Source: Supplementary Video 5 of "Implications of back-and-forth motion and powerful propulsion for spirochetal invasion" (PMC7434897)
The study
The authors film single Leptospira cells, thin spiral bacteria driven by two flagella lying beneath the outer membrane (one per cell end). They study swimming in liquid and at a liquid-agar border, and use optical tweezers to measure swimming force.

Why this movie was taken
It illustrates the force measurement. A 1-µm polystyrene (carboxyl latex) bead has stuck spontaneously, without linker, to a live Leptospira kobayashii cell in motility buffer at about 23 °C, and is held by a 1064 nm laser trap. Cells with the bead at the posterior end were used for these measurements. Single-panel dark-field view: brightness is scattered light, with no fluorescent marker. Labels in the first frame point to "Cell" and "Bead"; a later label reads "10x slow motion", so playback speed appears to differ between parts. The method's recording rate was 500 frames per second; no clock or scale bar is visible in the frames supplied.

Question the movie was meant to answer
How, if at all, does the position of a trapped bead change over time when it is attached to a swimming cell?

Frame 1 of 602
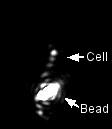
A single Leptospira cell is tethered through its own surface to a bead in a laser trap, so its swimming can be read as a pull on the bead. Known from other work, the cell body is a tightly wound right-handed helix, and a motor near each end turns one short, stiff flagellum inside the periplasm. The rotating flagella bend the ends, into a spiral at the leading end and a hook at the trailing end, and make these gyrate while the helical body counter-rotates and screws through the fluid. At this scale drag dominates and inertia is negligible, so thrust is balanced at once by drag and the trap. The trap acts like a weak spring, and bead displacement from its centre reports the cell's force.

Here the cell body shows as a row of scattering spots, probably successive helical turns, with gaps where parts lie out of focus or scatter weakly. A longer stretch extends to one side of the bead and a short stretch appears to emerge on the other, so the bead probably sits near one end, consistent with posterior attachment. Bead glare hides the contact site. One frame cannot show whether the motors are turning, which way the cell is heading, or whether the bead is already displaced.

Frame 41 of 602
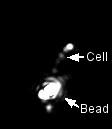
The cell is motile: both ends sweep around while the bead stays nearly in place. The longer arm starts fairly straight with a bright tip, bends into an arc, reaches out to the side as a faint curve, then shows a bright tip again. The bright tip is probably the bent end turning toward the optical axis, so more of the body stacks up in one spot. The shorter arm curls under the bead, swings out to the side, then returns beneath it. Such large, changing bends at both ends fit gyration driven by the periplasmic flagella. Rolling of a bent body could contribute, and these samples cannot give rate, handedness or swimming direction.

The bead's glare changes outline but shows no clear sustained displacement, so gyration has not yet produced a resolvable net pull against the trap. The shorter arm reaches farther than it first seemed, so the bead probably sits somewhat inward from that end.

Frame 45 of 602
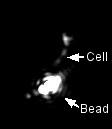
The cell now appears to pull the bead off its resting place, toward the longer arm. From the previous frame, the bead moves by roughly a quarter of its glare width, nearly all of it in the last step, and the longer arm's tip advances in the same direction. Because bead and arm advance together, the cell seems to be towing its load with the longer arm leading, as expected for a bead near the posterior end. As thrust exceeds the trap's pull, the bead should move outward until the restoring force balances it. One brief shift could still be gyration-coupled wobble or thermal motion, so sustained displacement is the test.

Both ends keep moving. The leading tip changes from a compact spot to a dimmer, forked shape, probably as its bend turns partly into view. The shorter arm swings from beneath the bead out to its side, probably gyration driven by the trailing flagellum.

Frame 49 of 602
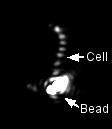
The cell keeps the bead forward while its body swings the bead sideways. The bead moves to the side by about two-fifths of its glare width, mostly in one quick step, but gives up almost none of the advance it had just made. The pull has therefore outlasted a single wobble, which supports thrust from the cell held against the trap. The sideways part is a separate motion: the longer arm's tip shifts the opposite way as it reaches farther from the bead. Opposed motion of this kind fits a bent body rolling or pivoting about a point between them, with drag on the sweeping arm pushing back on the trapped bead.

The longer arm now resolves into a row of nearly even spots ending in a hooked tip, supporting successive helical turns as their source. It has probably rotated into the focal plane, which would explain part of its greater apparent reach. The shorter arm swings toward the longer arm's side, so both ends keep changing orientation.

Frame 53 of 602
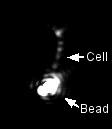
The cell's body swings the bead back sideways but still holds it forward. The bead returns to the side by roughly 40% of its glare width, most of it in the second half of the interval, while the longer arm's tip shifts slightly the other way. This undoes the previous swing, as expected for a rolling or pivoting body with the trap helping to bring the bead back. Along the cell axis the bead first edges farther toward the longer arm and then gives up some ground, yet it ends still about a quarter of its glare width ahead of its resting place. Sustained pull and sideways swing are thus two separate parts of the motion, and the pull has now lasted through several samples. Sparse sampling does not give a swing speed.

The longer arm first extends a little, then its tip drops back toward the bead. Its helical turns dim and its hooked end again looks forked, so the arm may have tilted out of focus as well as yielded. The shorter arm fades and only a spot beside the bead remains, so its motion is unclear.

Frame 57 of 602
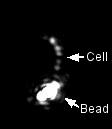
The cell loses the forward position it had been holding, and bead and body slip back together along the cell's long axis, away from the longer arm. The bead moves by about a quarter of its glare width and ends at its original resting place, with almost no sideways motion. The trap is probably drawing the bead back as the cell's net pull weakens. Stopping at the resting place fits release into the trap better than backward thrust, which would have carried the bead past it, although a brief reversal cannot be excluded. The longer arm's tip drops by more than the bead and swings sideways.

The longer arm curves, and its hooked tip turns into view with a faint extension to the side, so some of its apparent shortening is bending or tilt. Its helical turns also reappear at new spacings, as a rolling body would produce, though focus changes could contribute. A spot beside the bead fades and returns farther back, probably the shorter arm still gyrating.

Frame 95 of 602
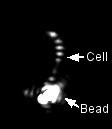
The cell keeps turning both ends, with a quieter stretch in the middle, while the trap holds the bead near its resting place. The earlier held pull is not repeated here. The longer arm first fades and swings from one side of its axis to the other and back. It then keeps one bowed shape for several samples, draws its tip in toward the bead, and finally reaches out again, hooked and bright. Five evenly spaced helical turns near that tip sharpen together, so the arm has probably rotated into focus, although real advance past the bead would also lengthen it.

The shorter arm appears beneath the bead, then sweeps progressively out to its side, consistent with gyration at that end or rolling of the whole bent cell.

The bead makes small shifts throughout. Near the close these become axial: the bead slips back and forth, then drops away from the longer arm by about a seventh of its glare width as that arm reaches out. This opposed motion favours a swing or reaction to drag over forward pull. It may belong to a rhythm too fast for this sampling to resolve.

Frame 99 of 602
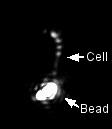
The cell keeps rolling or gyrating, and the bead drifts with it: it moves by roughly a seventh of its glare width, partly toward the longer arm and partly sideways, mostly in the later part of the interval. The axial part roughly undoes the previous slip. The longer arm's bright bend makes no matching net advance, so this is probably the trap and the turning body shifting the bead back and forth rather than a new tow. Changing glare makes so small a shift uncertain.

The longer arm's helical turns first come into view nearly all the way to the bead, then the middle stretch dims to a thin line while a faint spot appears beyond the bright bend, probably the hooked end leaving focus. The spots shift slightly toward the bead and then back, as a turning helix could produce, but sampling cannot give its direction. The shorter arm's side spots fade early, so that end has probably swung out of focus or behind the bead's glare.

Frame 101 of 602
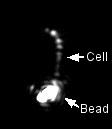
The rolling or gyrating cell shifts the bead back away from the longer arm by about an eighth of its glare width, all in one step, largely undoing the axial part of the previous drift. The longer arm's bright bend moves slightly the other way, so cell and bead again do not advance as a unit. This adds to the evidence for a swing or reaction to drag, with the trap probably limiting the excursion, though it does not exclude weak thrust.

The longer arm's hooked end now reads as a short chain of turns curving to the side, so it has probably rotated partly back into focus. Farther down, one helical turn spreads into a dim streak, and the stretch nearest the bead swings sideways with it, consistent with the body being carried along near its attachment. A spot beside the bead brightens and sits farther out, probably the shorter arm swinging back into view, although the bead's changing diffraction pattern could mimic it.

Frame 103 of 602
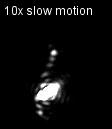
The clip now starts again from the beginning in slow motion, so the same cell is in the same posture as at the opening. This image matches the first frame of the movie, and the longer arm's shorter reach and new lean are a return to the start, not a contraction or a loss of pull. Everything that follows is the episode already seen at normal speed, now with in-between moments that were skipped before.

As at the opening, the longer arm is probably tilted or bent out of the focal plane, since its helical turns show as separate spots leading to a bright tip with a faint spot beyond. The shorter arm lies on the opposite side of the bead, with two bright spots and a faint curved end that is probably its hook. This supports the cell lying alongside the bead, with contact somewhat inward from the presumed posterior end.

The bead is at its starting place. Slower playback should show whether the bead shifts in step with the gyrating ends, and how the forward pull and its loss, seen earlier only in a few samples, were built up.

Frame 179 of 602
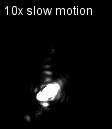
The cell turns its ends in bursts, and the bead, though never towed, is knocked sideways by them. After an early burst both arms nearly settle, and for much of the first half they only creep. The longer arm's tip opens from a compact spot into a forked shape and returns to a compact spot. A second burst then sweeps it into a smooth hook-like arc, which fades to a few evenly spaced turns. The spots near the bead also travel along the arm, as turns of a rotating helix would.

The bead's clearest shifts, each about a fifth of its glare width, are sideways and fall in the two bursts. The second comes as the longer arm's base swings to its opposite side and the arc appears. That opposed motion again fits drag on a rotating body pushing the trapped bead, and neither shift is sustained. The shorter arm moves between its side and beneath the bead, then reaches far out sideways, so it gyrates too. During the quiet stretch the bead is quiet as well, so most of its excess motion comes from the turning cell and not from thermal jitter.

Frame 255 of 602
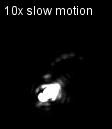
The cell's two ends now move independently, while the trapped bead stays essentially where it was. The longer arm goes from a straight row of turns to a hook, a bright compact tip and then a faint arc. The whole cell then nearly halts in that posture, with both arms and the bead still. It moves again, and the longer arm settles into a broad arc that it holds to the end of the interval, with the turn nearest the bead almost fixed. Meanwhile the shorter arm swings from its side to beneath the bead and back more than once. A rigid bent body rolling as a unit should reorient both ends together, so this favours separate gyration, each end probably driven by its own flagellar motor. The longer end is truly slow here, because its arc keeps its shape in the frames between as well.

A quick sideways shift of about a sixth of the bead's glare width accompanies the early turning, again opposite to the longer arm's base, and is soon lost. Any net thrust is too small or too brief to displace the bead lastingly against the trap, even though one end keeps moving.

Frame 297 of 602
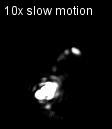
The cell's leading end appears nearly stalled for most of this interval while the trailing end keeps moving. The longer arm holds much the same broad arc, and the shorter arm comes into view at its side and sweeps steadily back toward the bead's underside. The arc's persistence at closer intervals makes a coincidental match of phase less likely and favours a slow or paused leading flagellum. It also strengthens the case that the two ends can move independently.

At the close, the longer arm's tip snaps into a bright spot as the shorter arm takes its biggest swing, so the leading motor may have resumed, or the whole body may have rolled.

The bead creeps sideways by about an eighth of its glare width, fastest in that last step, with a smaller component toward the longer arm. The longer arm's base shifts to the opposite side, which again suggests reaction to drag. The arc also edges forward, so weak thrust may contribute, but sustained pulling is not established.

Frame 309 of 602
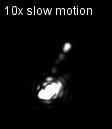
The cell's leading end moves again, supporting a temporary slowdown or pause rather than a stopped flagellar motor. The longer arm's bright tip sweeps smoothly across its axis as the broad arc straightens, then nearly settles. Its helical turns near the bead hardly move, so the distal bend is probably reorienting more than the whole arm is pivoting. The shorter arm moves on a different schedule: it flicks out to the side as a bent streak, returns beneath the bead as a spot, then disappears, probably out of focus or behind the glare. This again favours separately driven ends.

The bead shifts sideways by about an eighth of its glare width, mostly in the first step, and largely stays there. That shift precedes most of the leading tip's sweep and coincides with the shorter arm's flick, so drag on the trailing end may contribute as much as the longer arm's reaction. With no clear axial advance, the displacement does not establish forward thrust.

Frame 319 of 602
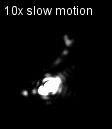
The cell pulls the bead forward, and slow motion now resolves the advance seen at normal speed as a single step. The bead first shifts a little sideways with hardly any axial movement. It then advances toward the longer arm over several successive frames, by about a fifth of its glare width in all, while that arm's tip and the shorter arm shift the same way by similar amounts. This shared axial motion is hard to explain by the earlier opposed swings alone. It fits the flagella turning the body strongly enough for thrust to stretch the trap "spring". The bead starts from close to its usual resting place, so recoil of the trap after a backward excursion does not explain it.

The leading tip opens from a compact spot into the hooked shape before and during the advance, so that end is reorienting. The longer arm also leans slightly sideways, so some swinging persists. The shorter arm emerges faintly at its side, then shows two spots, confirming that it had been out of focus or hidden.

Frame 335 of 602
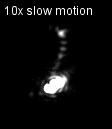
The cell draws the bead farther forward and holds it there, so the last advance was not a brief surge. The bead gains about another seventh of its glare width before giving back part of it. At its farthest it lies about two-fifths of its glare width ahead of rest, a little more than one spacing between helical turns. Slowing of the advance is expected as the trap's restoring pull rises to meet the thrust.

The longer arm swings upright as its tip closes from a hook into a bright spot, while the shorter arm sweeps toward the bead's underside and then partly back. For the first part the ends turn in the same rotational sense, as in a pivot of the whole cell, although two separately gyrating ends could coincide. The leading tip moves out well ahead of the bead and more helical turns come into focus. Some of that extra reach is probably tilt, and some may be the body sliding forward past its attachment.

At the close the bead jumps sideways by about a quarter of its glare width, after the longer arm has nearly settled. The longer arm does not follow, so drag or torque from the turning body, not forward thrust, probably drives this part.

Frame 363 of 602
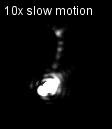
The cell holds the bead both forward and sideways, then lets the sideways part go. The bead at first continues its jump in the same direction, reaching nearly half its glare width from rest to the side, about one and a half helical turns. It then creeps back slowly while edging slightly farther forward. Near the close it swings quickly back to the axis, by about a quarter of its glare width, and drops backward by about a seventh, but still stays forward of rest.

During the slow creep the longer arm hardly changes: its outer turns stand nearly still and only those nearest the bead shift toward the tip. Thrust from a helix needs continued rotation, so a bead held far out by so still a body is not fully explained by thrust balancing the trap. The cell may have been briefly gripping a surface or been caught on the bead, which is a guess. Rotation matched to the sampling would look similar but is unlikely to last.

The shorter arm sweeps slowly from below the bead toward the longer arm's side, then fades. This sweep, while the longer arm nearly pauses, again suggests separate gyration. The longer arm's tip drops as the bead swings back, with a dim, forked shape that allows some tilt.

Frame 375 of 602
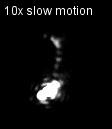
The cell loses the forward position it had been holding, probably because its net thrust has weakened and the trap is drawing the load back. The bead slips away from the longer arm by about a fifth of its glare width, mostly near the close, with little sideways motion. Together with the previous backward jump, this undoes the earlier advance, so the pull was sustained only for a while. A brief thrust reversal would look similar.

The arm starts moving before the bead. Its bright tip and helical turns shift toward the almost still bead, then cell and bead retreat together. The turns largely keep their spacing, so foreshortening by tilt cannot explain most of this lead. Body rotation could move the turns along, or the contact could be sliding on the cell surface, as beads on *Leptospira* can in other work.

The leading tip goes from compact to a sideways-opening hook, so that end is still gyrating while axial pull falls. The shorter arm stays too obscured to judge.

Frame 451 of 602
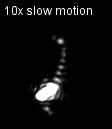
The cell pauses, then rolls vigorously, but its thrust does not resolvably re-stretch the trap. The bead stays close to where it was drawn back and makes no clear advance toward the longer arm. For a short while both arms and the bead are almost still, so the return of the load was followed by a brief halt.

Movement then restarts as the longer arm reaches outward without the bead, and the arm flips repeatedly from one bowed shape to its near mirror image. It straightens into a row of evenly spaced turns, then its base swings across by nearly half the bead's glare width while its faint tip bends the other way. It flips back to a bright hook, repeats the mirrored shape, and ends in the hooked arc. One full alternation takes about 25 slow-motion frames. Because the base moves as well as the tip, this probably includes rolling of the curved body, not leading-end gyration alone; handedness stays open.

The bead makes brief sideways shifts of up to about a seventh of its glare width as the arm's base crosses, consistent with drag reaction though not cleanly in step with it. The shorter arm re-emerges beneath the bead before the close, first as a bright spot, then as two spots, so it is also reorienting.

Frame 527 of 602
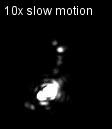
The cell comes almost to a standstill for much of this interval and does not resolvably stretch the trap. The bead stays within about a tenth of its glare width of its drawn-back position, apart from small wobbles near the close, so any axial thrust is too weak or brief to show. This supports the earlier loss of forward position as a lasting return.

The longer arm no longer flips between mirrored bows. Its base swings across early while the shorter arm sweeps from beneath the bead toward its side. Then both arms keep nearly the same shape and place through a long run of frames, and the bead's jitter is at its smallest. This is a real halt of rolling and of gyration at both ends, not repeated sampling of one phase. Switching or stalling motors, or brief contact with a surface, could cause it; the frames do not say which.

Near the close the cell starts again. The shorter arm flicks out to its side, and the longer arm's bright spot drops about a third of the bead's glare width toward it, while a faint spot remains near the arm's former reach. The hooked end has probably reoriented, bringing a different part of the bend into view.

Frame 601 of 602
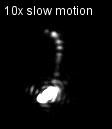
The cell rocks the trapped bead rhythmically along the cell axis while its body appears to slide forward past it. The bead drops back and recovers again and again, by about a sixth of its glare width, roughly once every 12 slow-motion frames. The shorter arm swings with the same period, so the wobble is tied to the cell's turning. If each frame is one exposure of the 500-per-second recording, this is about 40 per second, near the roughly 50 per second reported for the spiral end's gyration (PMC8837006). A back-and-forth of this kind is not sustained towing, and the drop at the close is one more half-cycle.

Over the same stretch the longer arm's tip moves outward by about two-thirds of the bead's glare width, or about two helical turns, while the shorter arm's greatest reach shrinks by a similar order. Opposite changes at the two ends, with the turns keeping nearly constant spacing, fit the body slipping through its attachment better than tilt alone. Surface-bound beads do move along *Leptospira* in other work (PMC8837006). The contact is therefore probably mobile, and a bead near rest need not mean weak thrust, because slippage would leave the trap little loaded. Across the movie, bead displacement fluctuates, with only one sustained forward pull.

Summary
*Leptospira* swims by turning a periplasmic flagellum at each end, known from other work to make the bent ends gyrate while the helical body rolls. Here the cell is stuck to a trapped bead, so pull and sideways drag reach the trap's "spring" through the cell surface. The movie shows one episode twice: the slow-motion part (from frame 103) restarts at frame 1 and repeats the same images with the moments between them. The forward pull at frames 45–53 is therefore the pull at 319–371, not a second event.

The cell works in bursts. Its ends turn and knock the bead sideways (103–195), with near-halts between (125–150, 197–211). The leading arm then holds one arc while the trailing end sweeps (229–289). From 313 the cell draws the bead forward, holds it, swings it far sideways (333–341) and lets it go by 377. After another halt the body rolls (395–451), nearly stops (477–511), then rocks the bead rhythmically and probably slides past it (535–601).

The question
The bead's position fluctuates about a fixed resting place; it does not drift steadily. Three kinds of motion stand out. First, one sustained pull: from 313 the bead moves toward the leading arm by up to about two-fifths of its glare width, about 1.3 helical turns, or roughly 0.9 µm if turns are 0.7 µm apart (PMC8837006). It stays forward to about 371 and is back at rest by 377. Second, a sideways excursion of nearly half a glare width within that pull (333–361). Third, short wobbles: sideways ones of up to a fifth of a glare width during bursts, and axial ones of about a sixth repeating every 12 or so slow-motion frames near the end.

The movie answers the question clearly for displacement, holding and return, and for the late rhythm. It does not give force, because trap stiffness is missing and displacements near a bead's diameter probably exceed the trap's linear range. Absolute times depend on assuming that each slow-motion frame is one recorded exposure, since the file stretches the clip fivefold although its label says tenfold.

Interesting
1. The attachment is probably mobile. The longer arm's greatest reach grew by about two turns as the shorter arm's shrank, partly reversed, then grew again (before 330, about 480–530, 601). Turns also moved toward a still bead at 363–371. A companion movie of this species shows a bead moving along the cell body. Sliding would unload the trap and make force underestimate thrust. Confidence is moderate to high, because tilt still contributes. Test: track turns and bead in three dimensions, and compare spontaneous with antibody-linked attachment.

2. The ends can move independently, and the whole cell can halt. The leading arc stood still while the trailing end swept (229–289), yet both ends stopped together at 197–211 and 477–511. Motors may pause or switch, or the cell may briefly touch a surface. Confidence is high for the halts, low for their cause. Test: film more cells far from the coverslip, and compare mutants with altered motor switching.

3. The pull is held by a nearly still body. At 341–355 the bead stayed far forward and sideways while the outer helical turns barely moved, yet thrust needs a turning helix. A temporary grip on a surface, or a bead caught on the bent body, could hold it. Confidence is moderate for the stillness, low for the cause. Test: repeat at different heights above the glass and read both trap axes against body rotation.

4. The late axial wobble keeps time with the shorter arm's swing (535–601). It would be about 40 per second at 500 frames per second, near the reported gyration of the spiral end. Confidence is high for the rhythm, moderate for its link to gyration. Test: compare bead and end frequencies across cells and viscosities.

